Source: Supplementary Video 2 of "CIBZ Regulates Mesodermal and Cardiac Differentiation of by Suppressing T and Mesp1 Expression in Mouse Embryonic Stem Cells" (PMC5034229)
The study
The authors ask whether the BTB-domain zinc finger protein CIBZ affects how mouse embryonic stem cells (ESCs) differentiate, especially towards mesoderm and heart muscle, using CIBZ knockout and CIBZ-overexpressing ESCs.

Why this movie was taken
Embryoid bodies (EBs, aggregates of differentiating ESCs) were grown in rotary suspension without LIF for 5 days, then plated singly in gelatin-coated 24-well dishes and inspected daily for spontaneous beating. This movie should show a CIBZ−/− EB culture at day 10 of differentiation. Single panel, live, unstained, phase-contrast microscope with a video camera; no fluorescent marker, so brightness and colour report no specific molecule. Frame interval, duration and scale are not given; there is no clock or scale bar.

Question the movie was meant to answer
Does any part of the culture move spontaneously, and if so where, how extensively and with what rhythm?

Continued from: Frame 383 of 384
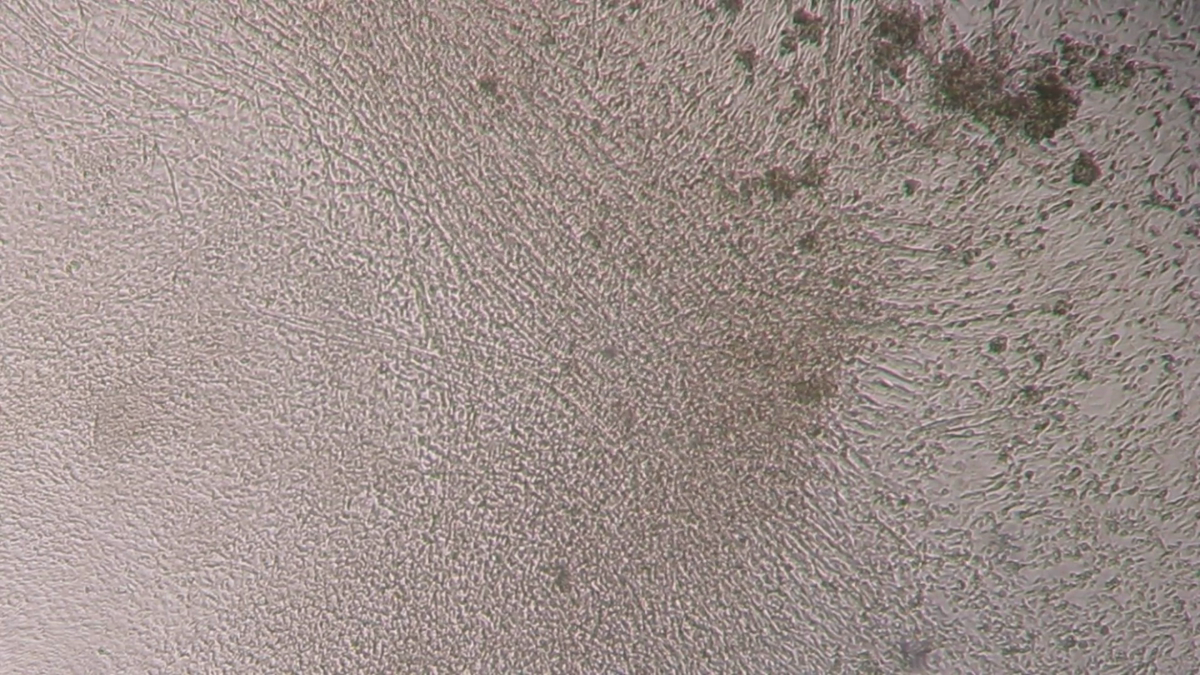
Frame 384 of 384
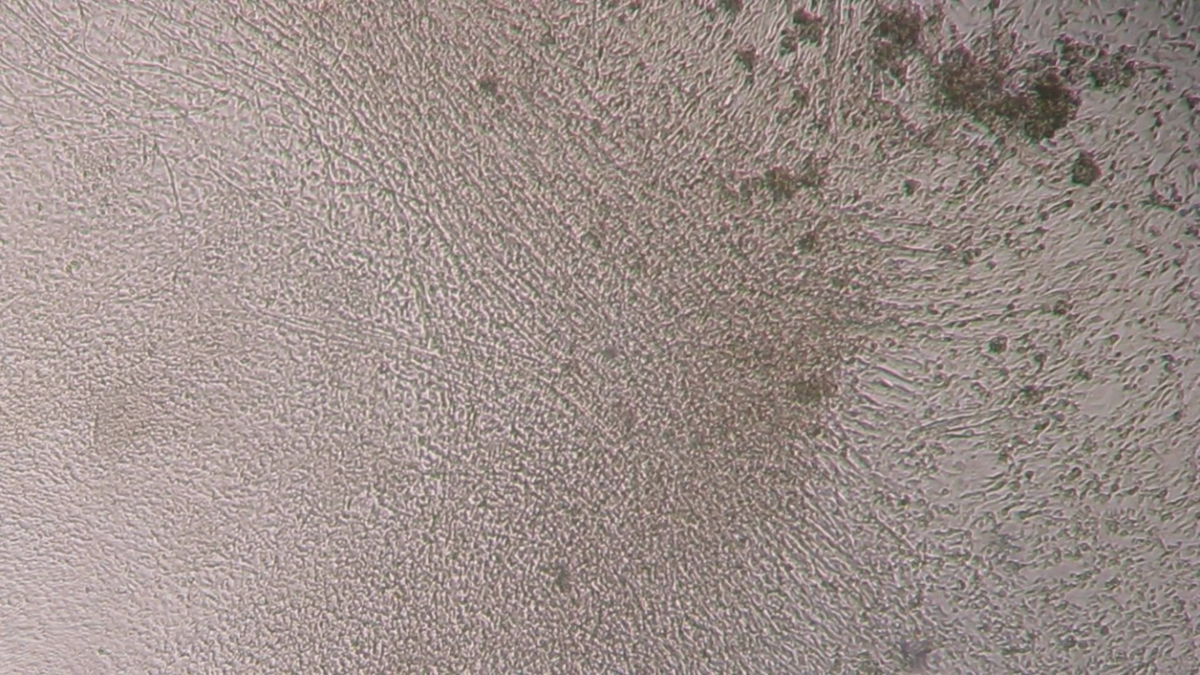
The core falls back toward rest in this last frame step, while its margin and the far end of the aligned band are still slightly displaced. If the small shift just before it was a true contraction, this is its release, with the core relaxing ahead of the neighbouring tissue. It ends too quickly for an ordinary beat here, whose return takes several frames, so an irregularity in the video's final images remains at least as likely.

One step adds little to the record of regular beating. Contractile tissue plainly formed without CIBZ in this culture, and its core and band share a rhythm. The movie does not show what CIBZ normally does to the process: the loss might raise, lower or leave unchanged the amount of heart muscle, and one beating field cannot decide between these.

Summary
Embryoid bodies differentiate into mixed tissues. If mesoderm yields cardiomyocytes, their pacemaker currents and calcium release drive sarcomere shortening, and gap junctions make neighbouring cells twitch together and tug on the tissue around them.

This attached CIBZ−/− culture does that. It has a dense, probably multilayered core, a band of aligned elongated cells running into it, and a flatter, sparser outgrowth on the other side. The tissue rests until about frame 9, then contracts 38 times by frame 379. In each beat the core is pulled quickly toward the aligned band and returns more slowly, while the far end of the band twitches in step. The movement is small, about a thousandth of the field's width, so it is easy to miss when stills are compared. The core's outgrowth-facing margin is stretched and follows late, probably passively. The outgrowth, the dark clumps on it and most of the packed sheet stay still.

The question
Yes, part of the culture moves spontaneously. Beating covers about a fifth of the field: the core, its margin and the aligned band (compare frames 9 and 12, 40 and 42, or 172 and 174). The rhythm is regular, with beats about 9.2 frames apart between frames 23 and 78 and about 10 frames apart after frame 140. The frame rate is not given; at 25 to 30 frames per second this would be roughly two and a half to three beats per second. A small extra shift of the core at frames 382 and 383 may be an early beat or a fault in the video's last images.

The movie therefore answers its question, but not what CIBZ does. The wild-type movie also beats, in a smaller patch and about every 36 frames, yet one culture of each genotype cannot show that CIBZ changes extent or rate. The genotype label is itself inferred from file order, and no marker identifies the moving cells as cardiomyocytes.

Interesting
1. Shortening is concentrated in two strips along the aligned band, one where it enters the core and one at its far end (frames 10 to 379). Aligned cardiomyocytes joined by gap junctions are the likeliest cause. The location is measured, the lineage a guess; skeletal muscle is a less likely alternative. Stain for cardiac troponin T, myogenin and connexin 43, beside wild type.

2. Beats become nearly a tenth farther apart between about frames 80 and 150, with unchanged excursion. Cooling on the stage could slow pacemaker cells, as it slows human stem-cell-derived cardiomyocytes (PMC10098744), but uneven frame timing is also possible. Confidence in a biological cause is low. Record with time stamps at controlled temperature, with calcium imaging.

3. Dark clumps, probably dead or shed cells, lie mainly over the outgrowth and do not move with the beat. Losing one copy of Zbtb38, the gene for CIBZ, increases apoptosis in early mouse embryos (PMC9055898), so extra cell death is conceivable here, but ordinary shedding is equally plausible. Compare cleaved caspase-3 and viability dyes between genotypes from plating onward.

